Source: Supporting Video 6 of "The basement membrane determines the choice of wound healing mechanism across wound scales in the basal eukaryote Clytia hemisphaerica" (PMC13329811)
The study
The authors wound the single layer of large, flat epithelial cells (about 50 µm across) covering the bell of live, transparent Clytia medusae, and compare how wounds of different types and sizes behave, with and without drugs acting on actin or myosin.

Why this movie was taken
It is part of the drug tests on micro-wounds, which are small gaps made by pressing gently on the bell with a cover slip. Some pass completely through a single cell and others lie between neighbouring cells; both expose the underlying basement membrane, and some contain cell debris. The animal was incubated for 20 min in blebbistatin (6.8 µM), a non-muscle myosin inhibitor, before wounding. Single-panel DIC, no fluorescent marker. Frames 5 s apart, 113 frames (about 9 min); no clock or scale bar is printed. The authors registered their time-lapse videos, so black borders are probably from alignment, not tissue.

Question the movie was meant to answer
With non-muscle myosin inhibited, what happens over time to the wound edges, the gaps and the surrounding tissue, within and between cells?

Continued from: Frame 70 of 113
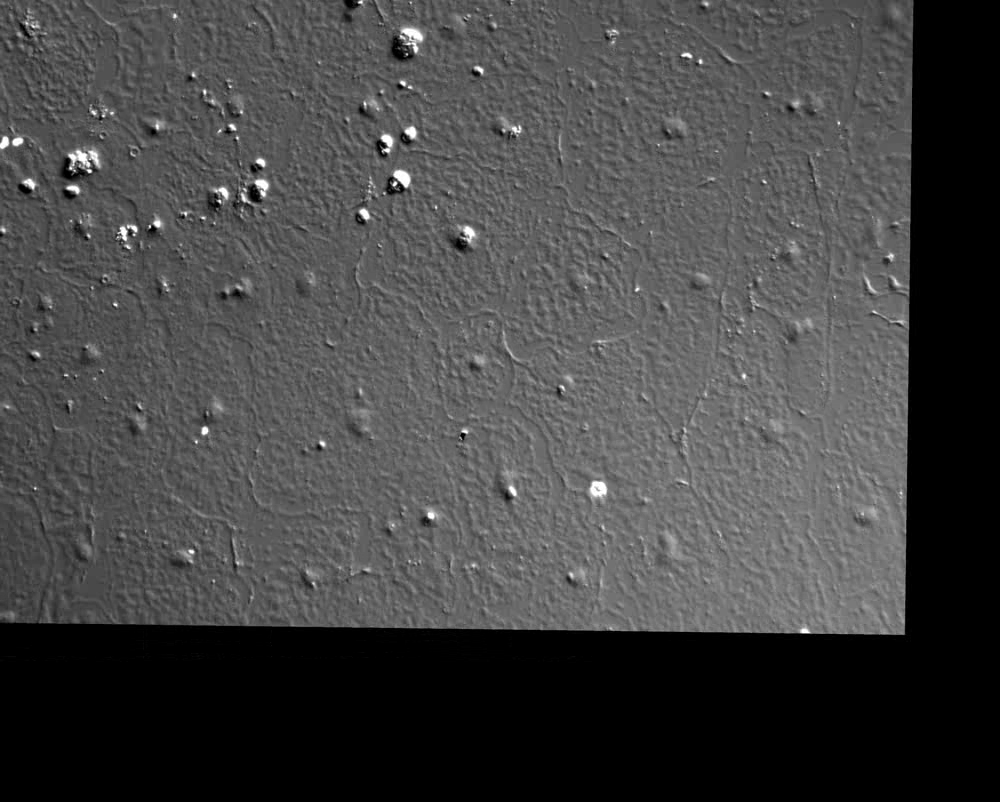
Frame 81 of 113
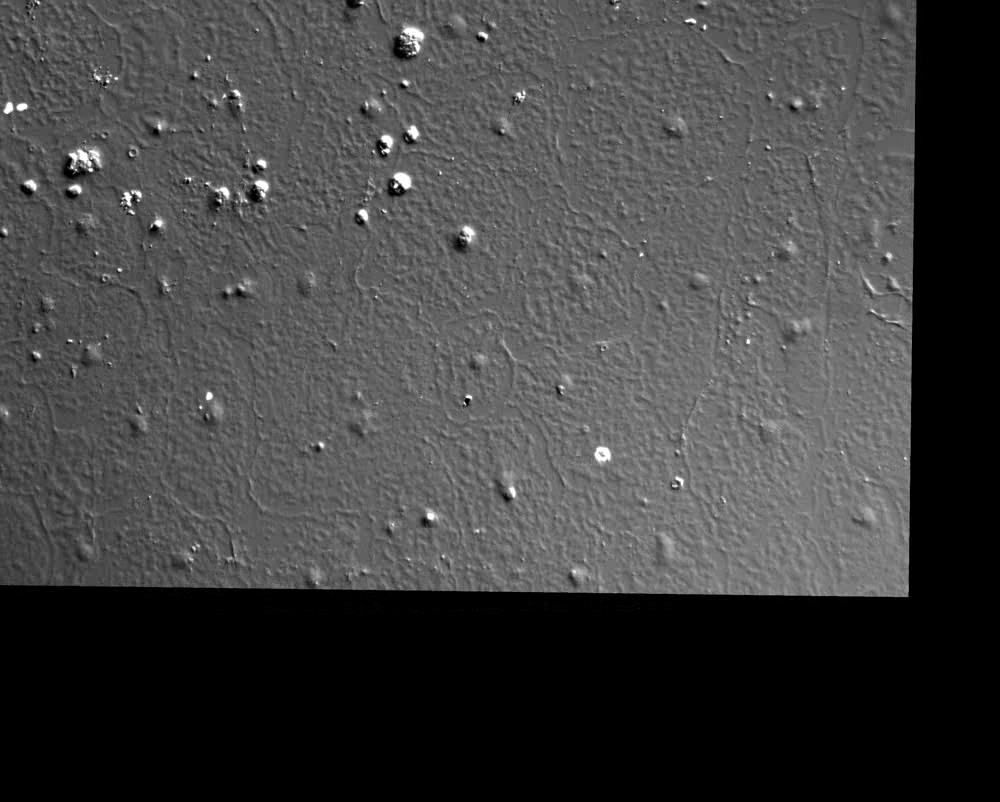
The epithelium keeps smoothing its crowded borders, and the repaired gaps stay closed with non-muscle myosin presumably inhibited. The long outer border that had straightened into a continuous ridge now fades into a thin, broken line, and the beaded cluster at its three-cell junction shrinks. The central cell's outer border and the straight border near the lower margin also lose relief. Landmarks keep their spacing, so the cells are probably unfolding excess edge membrane locally rather than being stretched.

The short new ridge below that junction rounds up into a tiny ring within about 10 s, then persists and becomes more refractile. It stays fixed to the tissue while loose debris slides past, so it is probably a membrane fold closing into a blister or vesicle; a minute pore is possible, but it does not widen.

At the outermost edge, one fold of the ruptured cell's rim becomes a longer ridge without visible closure. The narrow lobe's curved end almost disappears, while smooth lanes remain.

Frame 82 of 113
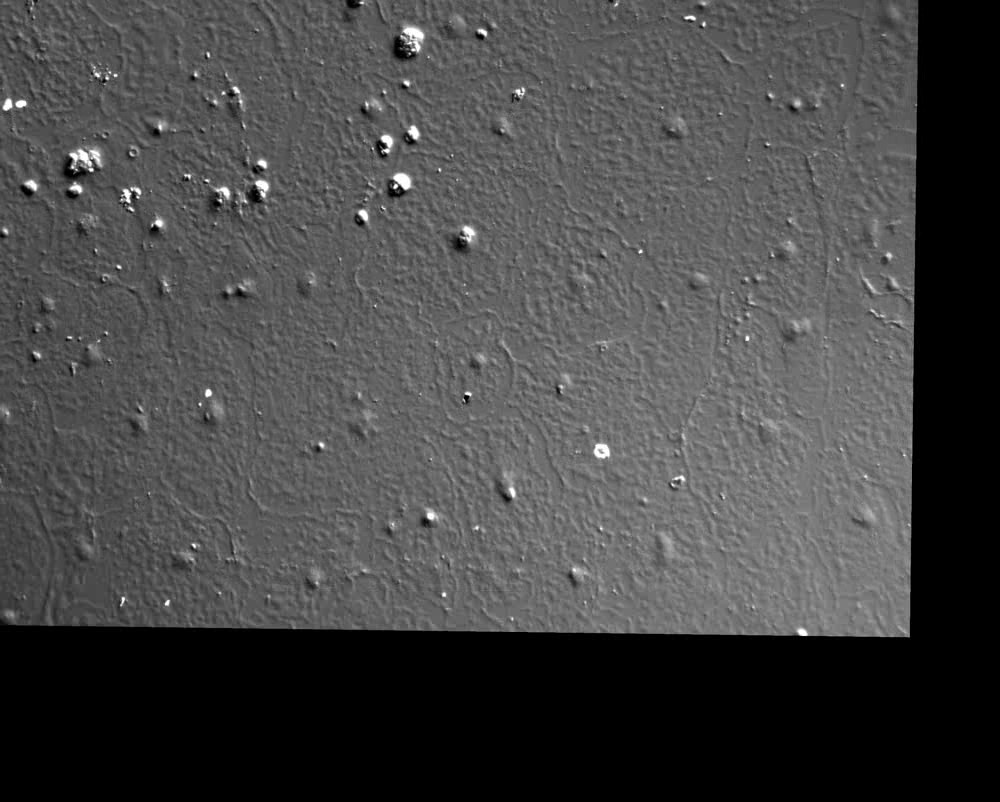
The epithelium barely changes over these 5 s. Cell borders and three-cell junctions stay in register, and the repaired gaps do not reopen, so there is no twitch or fresh retraction with non-muscle myosin presumably inhibited.

The tiny ring beside the outer border, just below the three-cell junction, is the one local exception: it stays anchored to the tissue but changes from compact and rounded to oblique and more open. A soft membrane fold or blister would deform this way, so my idea that it was closing into a vesicle is less secure. Tilting of attached debris is also possible, and a single interval cannot show a trend. The larger bright ring nearby shifts with the loose particles and is probably debris.

The strip of sheet newly in view along the lower margin is mostly continuous granular cytoplasm without an obvious thick-rimmed hole. The larger lower wound lies beyond this strip, so its closure remains unconfirmed.

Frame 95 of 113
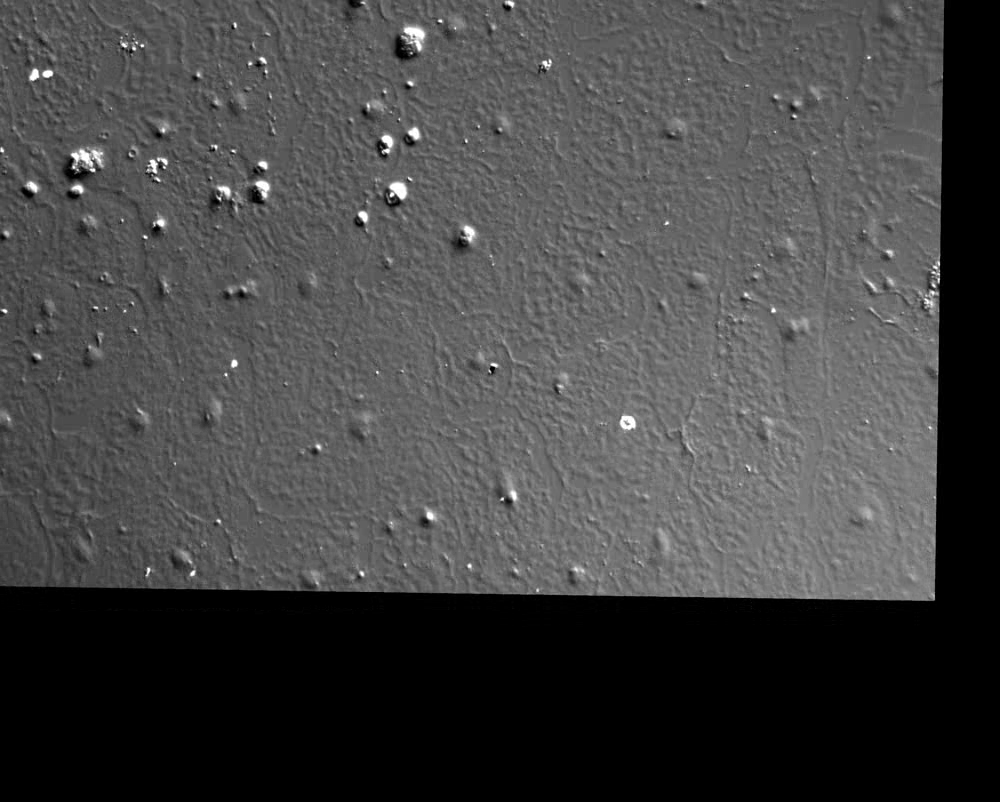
The sheet stays closed while one crowded border resolves its fold. Just below the three-cell junction on the outer side, the small ring loses its refractile rim within about 25 s and opens into a larger, thin-walled loop; as it does so it slides along the border toward the junction, by roughly a quarter of a cell's width, and joins it. By the end the loop has collapsed into a wavy ridge running on along the cell edge. That sequence fits a membrane fold unfolding and merging with the border better than a sealed vesicle. Attached debris is less likely but not excluded, since loose particles drift in much the same direction. A tiny gap between neighbours that opened and zipped into a seam remains possible, because DIC cannot show the loop's floor.

Elsewhere, borders near the lower margin and around the centre fade further, and the outermost folds, the ruptured cell's rim, lose some relief. Landmarks keep their spacing, again favouring local relaxation over stretching. Coarse, refractile material enters view inside that rim, so the ruptured cell's remains persist more than seven minutes into the movie. Smooth lanes still show no clear edge advance, leaving their coverage unresolved with myosin presumably inhibited.

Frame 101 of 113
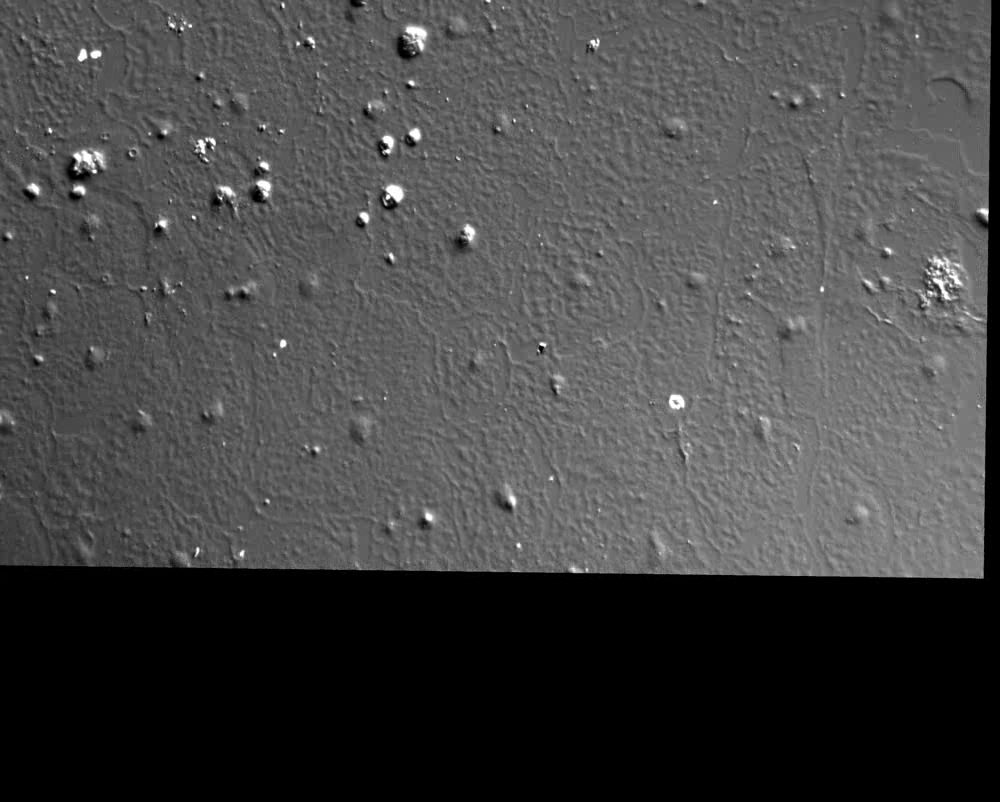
The ruptured cell's remains come back into view and have condensed: coarse granules that were spread along much of the cell at about 2 min now form one compact, rounded clump, roughly half as long, fixed to the tissue. Finer-textured surface surrounds the clump inside the buckled rim. The contents have therefore been gathered rather than cleared, with non-muscle myosin presumably inhibited; neighbours spreading around or beneath them could do this, as could the debris balling up by itself.

The repaired sheet stays closed over these 30 s while one cell border keeps remodelling. The wavy ridge below the outer three-cell junction does not simply flatten: its outer side branch and lower course fade, and the remaining relief gathers into a small, pointed pocket on a thin stalk. Slack membrane is probably being drawn into one fold; my earlier reading that it had merged back into the border was premature, and a tiny intercellular gap still cannot be ruled out.

Toward the upper margin, the ledged smooth area of the large wound widens into view. Its lamella front hardly moves over these 30 s, so crawling has stalled or finished there, and the floor beyond may be bare or thinly covered.

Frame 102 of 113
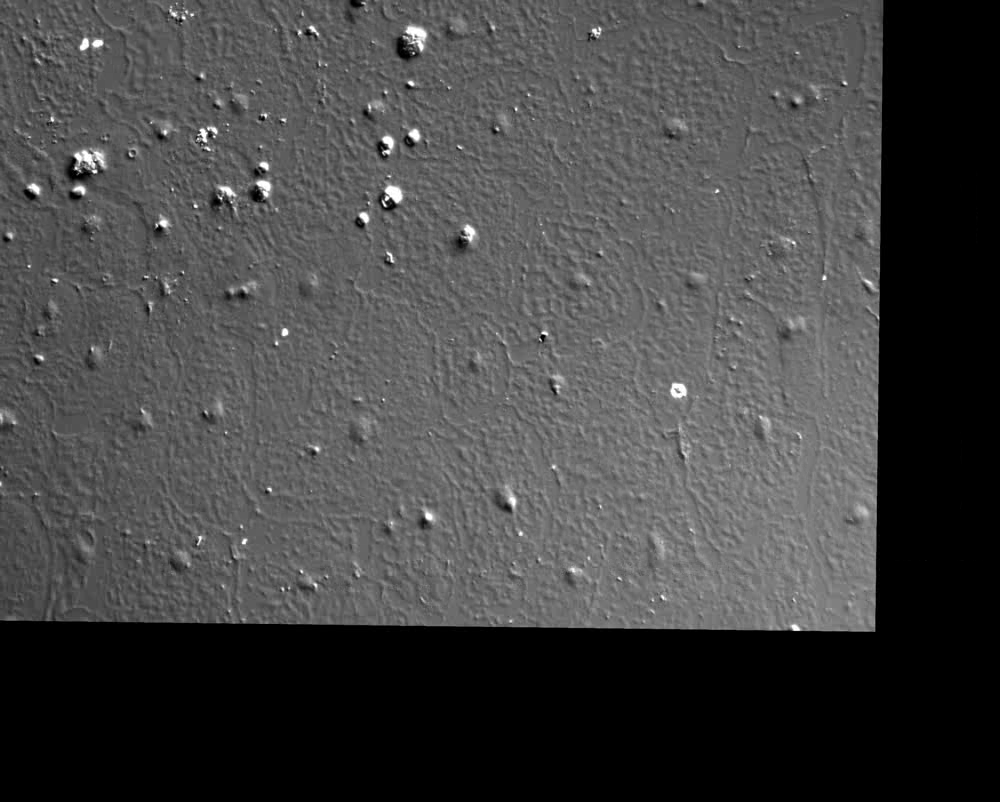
The repaired epithelium holds steady over these 5 s with non-muscle myosin presumably inhibited: cell borders and landmarks stay in register, and no closed gap reopens. The only local change is at the fold below the outer three-cell junction, where the pointed pocket looks slightly longer and broader, like a spindle, and its short side branch remains. Slack membrane at this border is probably still shifting, but one interval this small does not establish a trend, and a minute intercellular gap remains possible.

The imaged area has moved, so the ruptured cell's clump and the broad, ledged smooth area near the upper margin have left view; neither clearance nor closure can be followed there. The newly exposed lower strip is mostly continuous granular cytoplasm. At its inner end, curved ridges border smooth patches that were already there at about 2.5 min, so these lanes are long-lived; they could be thin, granule-free lamellae or uncovered basement membrane. The larger lower wound lies beyond this strip, so its fate stays open.

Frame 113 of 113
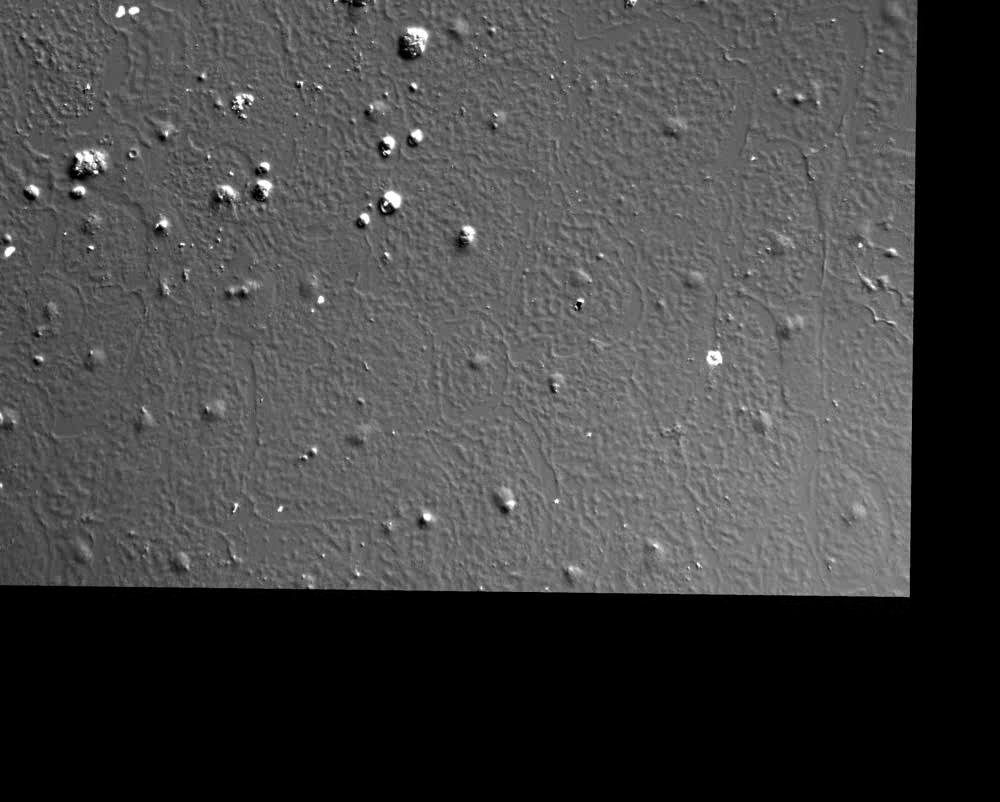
The slack fold below the outer three-cell junction finally resolves. Over about 55 s its spindle-shaped pocket narrows and shortens stepwise, leaving a few beads where the side branch was and a faint line along the border. The cell probably takes the excess membrane back into its surface or internalises it, though a tiny intercellular gap zipping shut would look similar. The trend reverses the slight enlargement I noted over 5 s.

Elsewhere, some borders gain contrast: an oblique seam near the lower margin and curved outlines around the central cell become easier to trace. Tissue landmarks stay in register, so borders still remodel individually, although focus may contribute. The ruptured cell's rim returns to view at the outermost edge as sharp, wavy folds. The lamella at the upper wound's inner corner still shows its old front and rear ledges, so no contraction has erased it minutes after the edges met.

Overall, with non-muscle myosin presumably inhibited, most visible micro-wounds closed within a minute or two and none reopened. This supports spreading of edge cells as sufficient for small gaps, without proof of complete inhibition. One large wound joined at its inner corner, but full closure of the two largest was not seen.

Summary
The Clytia bell is covered by a single sheet of flat epithelial cells on basement membrane. At the start, dozens of gaps, two much larger wounds and one ruptured cell interrupt this sheet, with non-muscle myosin presumably inhibited. Most small gaps shrink inward and vanish within the first minute, the smallest typically by about 40 s, as smooth ledges advance ahead of granular cytoplasm. This fits lamellipodial crawling, known from earlier work on this tissue (PMC5735930). Larger gaps follow more slowly; a broad one near the lower margin is mostly filled by 135–160 s. In the two largest wounds, broad lamellae crawl forward for minutes; the upper one joins at its inner corner by about 4–4.7 min and then stays unchanged. Meanwhile the sheet shortens by about 10% along one axis by 160 s, and cell borders rise into beaded ridges outlining whole cells, probably because recoil crowds the edges. Afterwards shape changes only slowly, most borders flatten unevenly, and no followed gap reopens. The ruptured cell's contents condense into a clump but are not cleared.

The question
With non-muscle myosin presumably inhibited, micro-wound edges advance, most gaps close within one to three minutes, and surrounding cells neither retract nor tear. Frames 1–13 show the rapid closure, 22–33 the larger gaps, 1–57 the lamellae of the largest wounds, and 57–113 the stable, smoothing sheet. Closure time rises with gap size, as crawling predicts. Small gaps in the untreated Movie S1 close over a similar one to two minutes, although time since wounding is unknown in both. Rounded gaps, probably within single cells, and elongated ones near borders both close, but without a membrane marker I cannot compare their rates rigorously. Spreading therefore probably suffices for small gaps. Inhibition is not proven complete, DIC cannot show actin or confirm resealed junctions, and the lower large wound leaves view before its fate is clear.

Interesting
First, borders ridge as gaps close, then flatten without net re-stretching. Untreated animals (Movies S1 and S2) also ridge and shrink, and more strongly: about 17–20% of area by 2 min against 10% here, and in S2 borders are still ridged at 6.5 min. Myosin may normally hold crowded borders taut, or those animals were simply stretched more; confidence is low with one animal each. Membrane and myosin markers across several animals, with matched compression, would test this.

Second, where the upper wound's edges meet, no contraction follows and the lamella keeps its width to the end. Earlier work reports that blebbistatin blocks exactly this step (PMC5735930). I am fairly confident of the sequence here, less so of the cause; drug washout with actin imaging should restore tightening if myosin is responsible.

Third, one fold near a three-cell junction rounds up, opens into a loop while sliding toward the junction, gathers into a pocket and disappears (about 5.5–9.3 min). It could be membrane uptake, a tiny intercellular gap zipping shut or, less likely, attached debris; confidence is low. A membrane dye plus a junction reporter, with endocytosis blocked, could separate these.

